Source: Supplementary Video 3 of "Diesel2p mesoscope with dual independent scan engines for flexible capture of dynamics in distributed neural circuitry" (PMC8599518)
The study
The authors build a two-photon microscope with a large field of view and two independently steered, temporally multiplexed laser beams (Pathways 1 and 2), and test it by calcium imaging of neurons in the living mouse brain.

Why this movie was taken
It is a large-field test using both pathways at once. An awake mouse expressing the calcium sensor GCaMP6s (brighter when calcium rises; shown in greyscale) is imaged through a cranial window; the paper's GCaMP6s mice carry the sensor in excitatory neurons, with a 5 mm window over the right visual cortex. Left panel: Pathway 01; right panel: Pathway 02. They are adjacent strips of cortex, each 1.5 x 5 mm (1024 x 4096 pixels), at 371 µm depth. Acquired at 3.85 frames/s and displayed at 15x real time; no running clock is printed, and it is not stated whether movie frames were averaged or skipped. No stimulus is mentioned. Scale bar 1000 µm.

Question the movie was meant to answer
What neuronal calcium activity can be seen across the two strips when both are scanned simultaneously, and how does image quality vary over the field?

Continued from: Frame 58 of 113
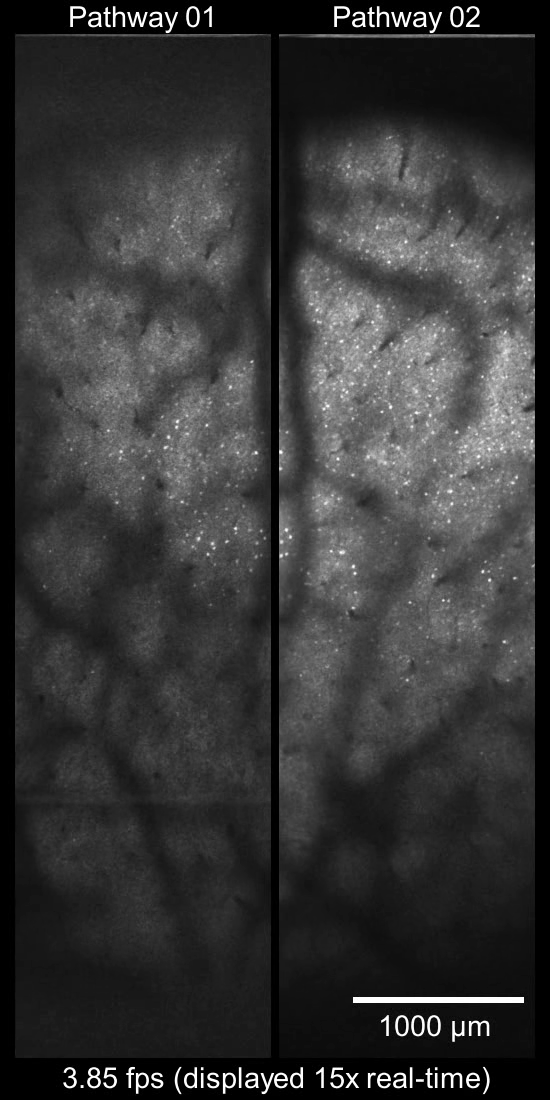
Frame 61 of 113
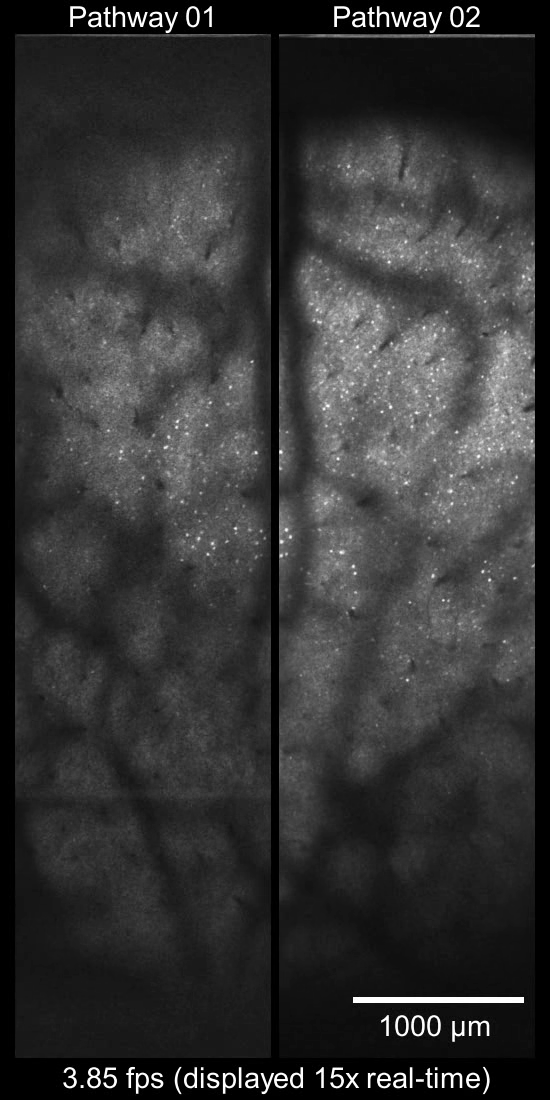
Diffuse calcium signal drops across both strips. The neuropil of upper and central Pathway 02 loses about 5 to 7% in only three frames, undoing the recent gain at its upper end, and the neuropil of Pathway 01 loses up to about 3%. The fall is largest in upper Pathway 02 and weak farther down, so it has a regional pattern. Input onto axons and dendrites may be withdrawn over a wide area, perhaps with a change in brain state.

The excitatory somata respond less. In upper-central Pathway 02 largely the same cells stay bright above the darker surround, with slightly more gaining contrast than losing it. In the border patch of Pathway 01, and in lower-central Pathway 02, more fade than brighten. If no frames were skipped, only about 0.8 s has passed, so slow GCaMP6s decay could hide a pause in somatic firing.

Because both strips dim together, more light-absorbing blood or a small focus shift could also contribute, even though the vessels stay in place.

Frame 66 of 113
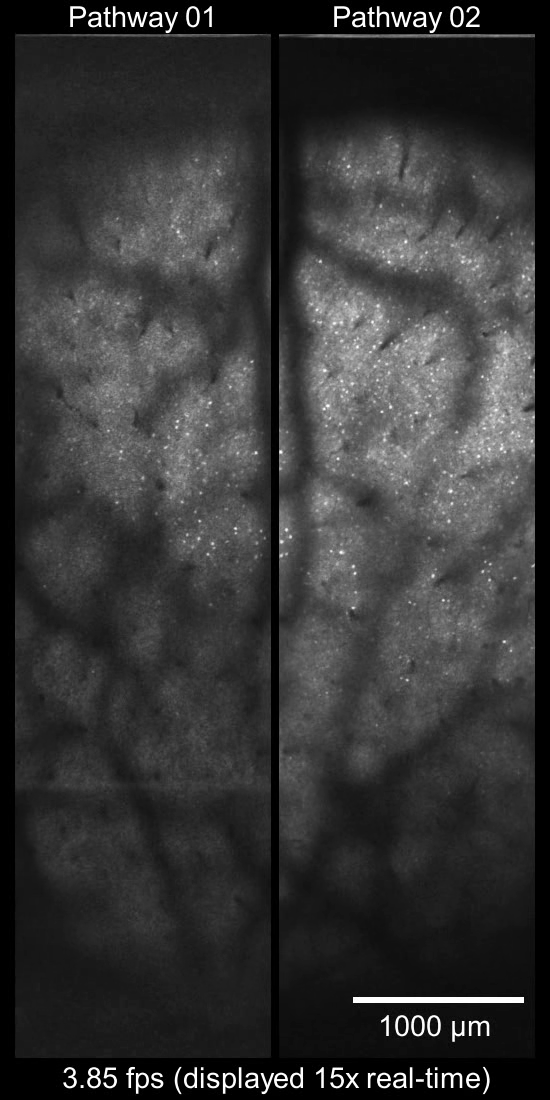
The diffuse calcium signal recovers in both strips. The neuropil brightens by about 4 to 6% in upper Pathway 01 and by about 2 to 4% in central Pathway 02, reversing much of the drop seen by frame 61. A broad return of input to dendrites and axons is a reasonable guess, and that a drop and then a recovery appear in both strips supports a cause they share. That cause could be the animal's state, but also a passing change in light-absorbing blood.

The excitatory somata show no matching burst. In upper-central Pathway 02 about as many brighten as fade, and in the border patch of Pathway 01 fading cells outnumber rising ones, although its brightest somata persist. In upper Pathway 01 several of the brightest somata stand out slightly more. So the diffuse input, if that is what returns, recruits few cells here.

If no frames were skipped, about 1.3 s has passed. Vessels keep their positions, so large movement does not explain the change, though slight movement in depth could.

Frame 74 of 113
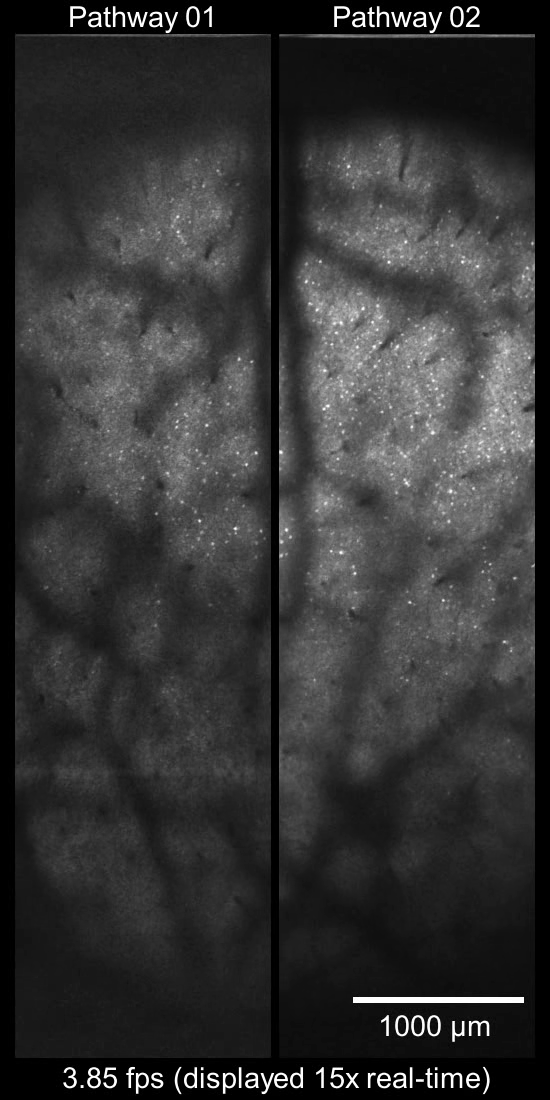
A second short swing of diffuse signal passes while excitatory neurons in upper Pathway 01 become more active. The neuropil of both strips crests near frames 68 to 69 and then falls, so by the current frame it is dimmer than at frame 66 by about 1 to 6%, depending on the region. If no frames were skipped, the fall takes about 1.3 s.

In the uppermost cortex of Pathway 01 about twice as many somata brighten as fade, even as the neuropil around them dims. In upper-central Pathway 02 the numbers are balanced: some cells switch on as others fade, so membership changes but no net recruitment is evident, and cells there look crisper partly because the neuropil has darkened. Farther down that strip and toward its outer edge more somata fade than brighten.

The border patch rises slightly around frame 70 and falls back, with its brightest cells persisting on both sides. These different courses fit local drive that varies between regions, on top of a diffuse signal they share. Vessels remain in place, though blood absorption or a slight focus shift could contribute to the shared part.

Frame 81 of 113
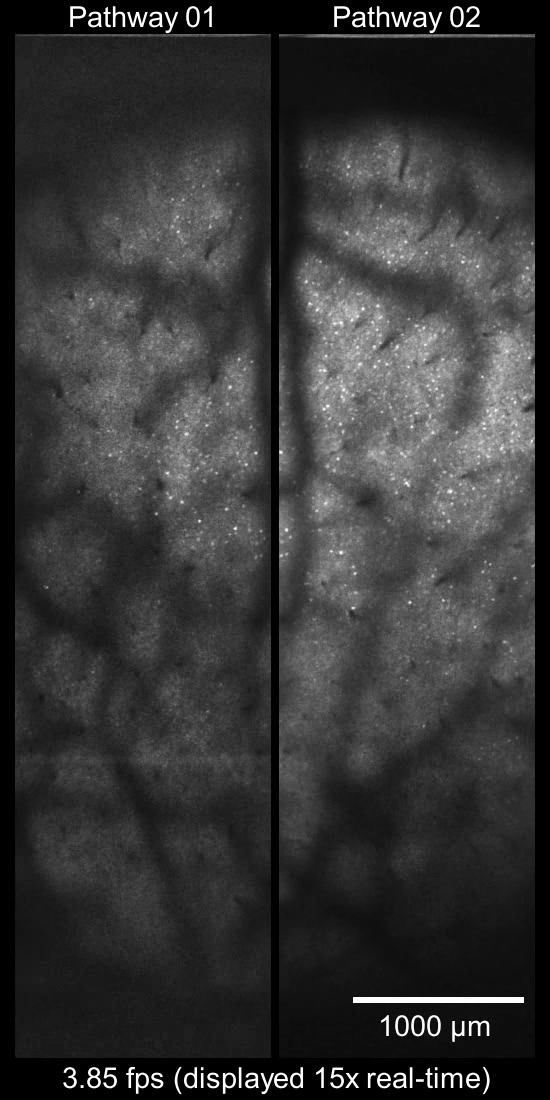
Diffuse calcium signal falls to a low and then rebounds in both strips. The neuropil is dimmest near frame 77, then gains about 4 to 6% in central Pathway 02 and about 5% in middle Pathway 01 over four frames, roughly 1 s if none were skipped. Axons and dendrites are probably receiving broader input again, perhaps with a change in the animal's state.

Some excitatory neurons begin to follow. In lower-central Pathway 02 several times as many somata brighten as fade, and on both sides of the border contrast dips to its low with the neuropil and then recovers. In upper-central Pathway 02 rising and fading cells are about equal, so the same scattered population stays bright with changing membership, while the uppermost somata of Pathway 01 lose a little contrast after frame 77.

Because both strips gain together, less light-absorbing blood is also possible. Somata rising along with the neuropil in some regions makes that less likely as the whole explanation. Vessels stay in place, though slight focus shifts remain possible.

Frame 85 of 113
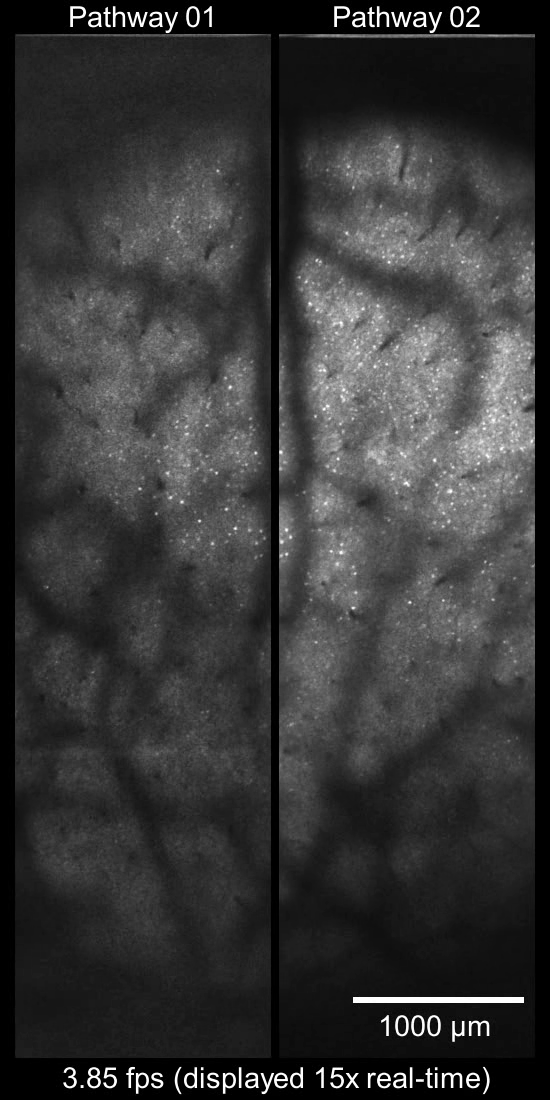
The rebound becomes recruitment in the border patch and across Pathway 02. On the Pathway 02 side of the border nearly all somata that change brighten, and in middle Pathway 01 about twice as many brighten as fade. Lower-central and outer Pathway 02 show the same strong bias toward brightening. Renewed shared or recurrent drive probably lets calcium rise in these cells together, as around frames 40 to 43.

Upper-central Pathway 02 joins weakly, with a few more somata rising than fading. Its neuropil climbs by about 2%, and that of the cortex just below by 4 to 5%, so somata and diffuse signal now move in the same direction through most of the strip.

Upper Pathway 01 does not share this: more of its somata fade than brighten and its neuropil dims slightly. If no frames were skipped, all of this takes about 1 s. Opposite changes beside stable vessels argue against a uniform optical cause, although slight local defocus remains possible.

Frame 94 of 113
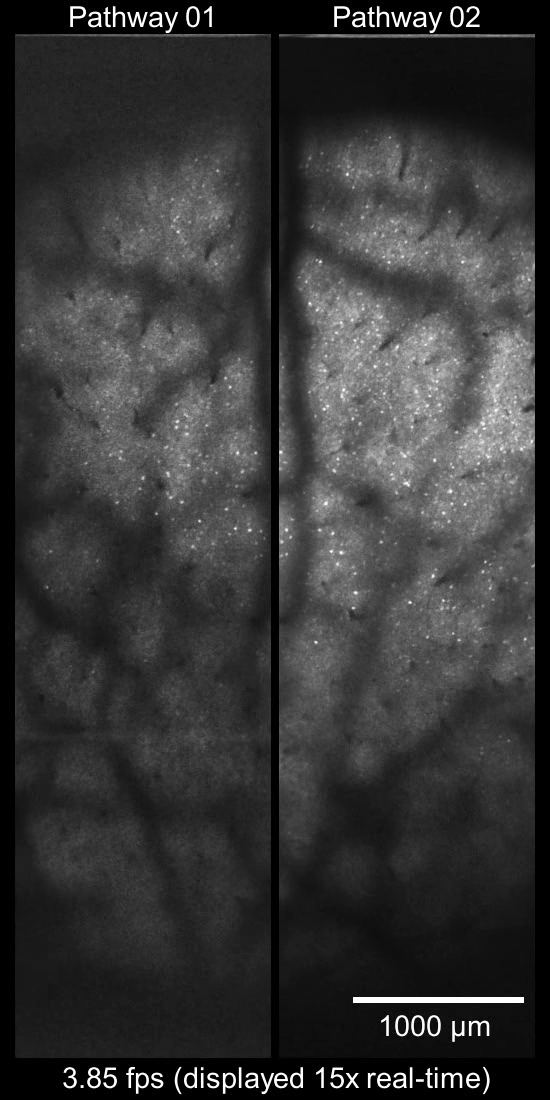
Activity is moving away from the border patch. Most excitatory neurons there that change are fading, by about two to one in middle Pathway 01 and nearly three to one across the border, although a few of the brightest somata persist. The neuropil at the border dims by about 3 to 5%. If no frames were skipped, about 2.3 s has passed, long enough for calcium to be cleared after the rise seen at frame 85.

Other groups brighten. In Pathway 02 below the level of the border patch, toward the outer edge, about twice as many somata rise as fade. In Pathway 01, the uppermost cortex and the part of the middle cortex farthest from the border also gain somata, with a slight rise in upper neuropil. Separate changes in local drive would explain this redistribution.

Upper-central Pathway 02 shows turnover, with nearly equal numbers rising and fading, while its neuropil eases by about 2%. Opposite changes beside stable vessels make a uniform optical cause unlikely.

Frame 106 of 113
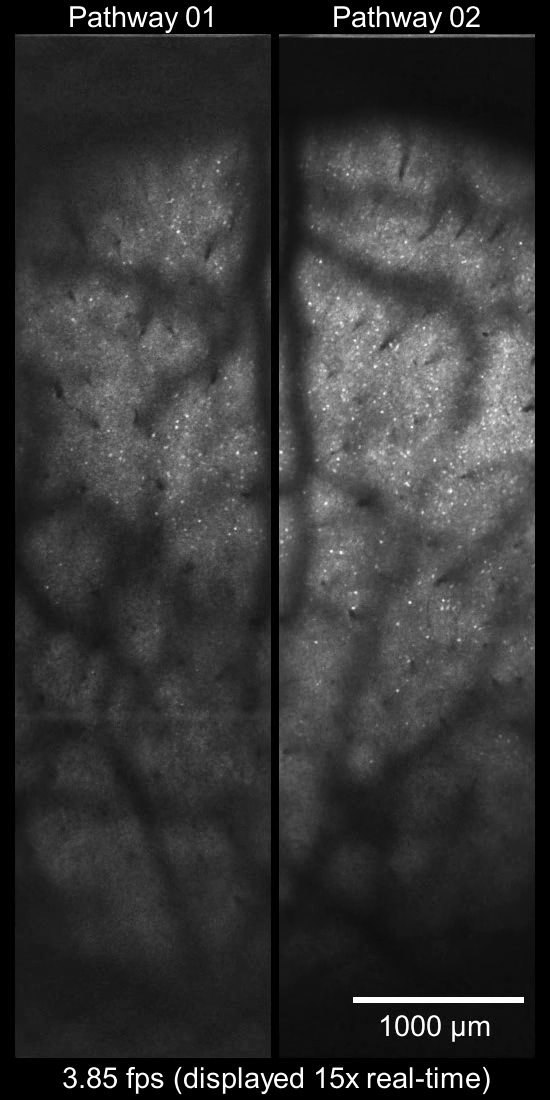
Activity shifts from the border patch to upper Pathway 01. Near its upper end, toward the border, a small group of excitatory neurons switches on from about frame 97, and most are still bright in the current frame; roughly twice as many somata there stand out strongly as at frame 94. The neuropil around them gains little and then dims, so the drive may be confined to those cells and their neighbours.

Meanwhile, many long-lasting border somata in middle Pathway 01 and just across in Pathway 02 lose brightness gradually, though a few still stand out. If no frames were skipped, the interval lasts about 3 s, long enough for GCaMP6s to report slackening firing as calcium is cleared. Cells fading on both sides again fit a patch that shares drive. The fade also weakens the idea that these cells are bright only from heavy expression or high resting calcium.

Elsewhere in Pathway 02, more somata fade than brighten at the upper end and below the border level, while upper-central cells turn over about equally. Its neuropil crests slightly near frames 100 to 102 and then dims. Since upper Pathway 01 brightens as other regions fade, a focus shift shared by the whole field is unlikely.

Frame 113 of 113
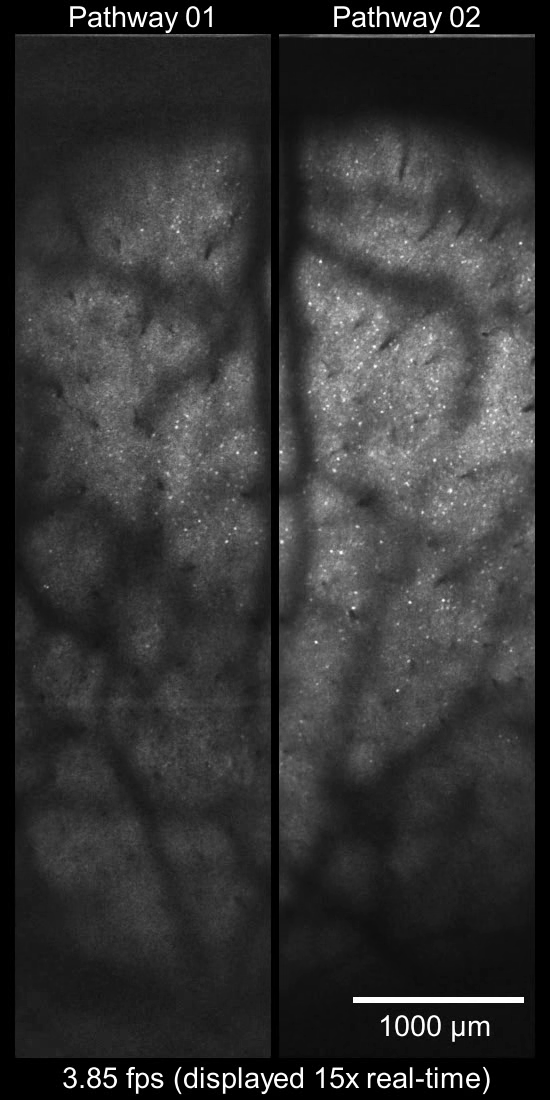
Excitatory neurons end the recording without a synchronized burst. The group that switched on in upper Pathway 01 is already waning: more somata fade there than brighten, which fits slackening drive. If no frames were skipped, about 1.8 s has passed, so slow GCaMP6s decay could carry part of what remains.

In upper-central Pathway 02 many of the same scattered somata still stand out, with no clear net change, and several in the cortex just below brighten. The neuropil of central Pathway 02 dims by a further few per cent, most toward the outer edge, so diffuse input may be easing while some cells keep firing. The border patch no longer fades as a group, and a few of its somata persist, so its quieting is incomplete.

Across the movie, two kinds of change are mixed. A diffuse signal rises and falls in both strips, while small groups of somata switch on and off region by region. Shifting local drive on top of a shared input would explain both, though blood absorption could add to the shared part. Somata never resolve well toward the ends of the strips, so activity there remains unknown.

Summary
Excitatory neurons let calcium in when they fire. GCaMP6s binds it and brightens, then fades over about a second or longer as calcium is cleared. Times below assume no skipped frames, so the movie spans about 29 s; each displayed frame blends several neighbours, so onsets are smeared by about a second.

Two kinds of change are mixed. First, the diffuse neuropil signal rises and falls in both strips, cresting near frames 19, 43, 69 and 85 (5, 11, 18 and 22 s), with lows near 29, 62 and 77. In central Pathway 02 the swings between a low and a crest are mostly about 7 to 12%; they are smaller in most of Pathway 01. Second, groups of somata change region by region. A patch spanning the border brightens in the first 2 s, fades to a low near frame 31 (8 s), rises strongly by frames 40 to 43 (10 to 11 s), wanes, rises again by frame 85 and fades after it. Upper-central Pathway 02 gains somata by frame 21 (5 s) and again by frame 43, then mainly turns over. A small group in upper Pathway 01 switches on around frames 97 to 106 (25 to 27 s). The rise at frames 40 to 43 is the broadest and includes most of both strips. No travelling wave is established.

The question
The movie answers partly. Both strips show cell-sized calcium signals at the same time, with shared changes (frames 40 to 43) and local ones (upper Pathway 01 at frame 106). Single frames cannot separate firing from high resting fluorescence, and no traces, stimulus or behaviour are given.

Image quality is uneven. Somata and vessels are sharpest in the upper and middle cortex, as frames 1, 52 and 113 all show. Pathway 02 is generally brighter there, while surface-vessel shadows hide cells and both ends stay dim. The tissue hardly moves sideways, by a few micrometres at most, but depth is not reported. Whether the optics, window edge, cortical curvature or expression limits the ends cannot be determined here.

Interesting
1. Border somata on both sides dip together near frame 31, rise by frame 43, rise again by frame 85 and fade by frame 106. They may form one network with shared input. Confidence is moderate for the shared change and low for its cause. Correlating motion-corrected traces across the border, then mapping visual areas and receptive fields, would test this.

2. The neuropil of the two strips fluctuates together, and middle Pathway 01 usually crests one to three frames before central Pathway 02. The swings are regional, which argues against laser power. Shared input or behavioural state could cause them, and arousal is known to affect several areas of mouse cortex at once (PMC5883328); blood absorption could mimic them. Confidence is high for the shared change, low for the lag and its cause. Longer recordings with pupil, running and a calcium-insensitive reference dye would test it.

3. Somata and neuropil often part: neuropil falls while recruited somata keep their contrast (frames 21 to 27 and 58 to 61). Slow somatic calcium could outlast a withdrawn input. Confidence is moderate for the separation and low for its cause. Axon-targeted and soma-targeted sensors in separate channels would separate these explanations.

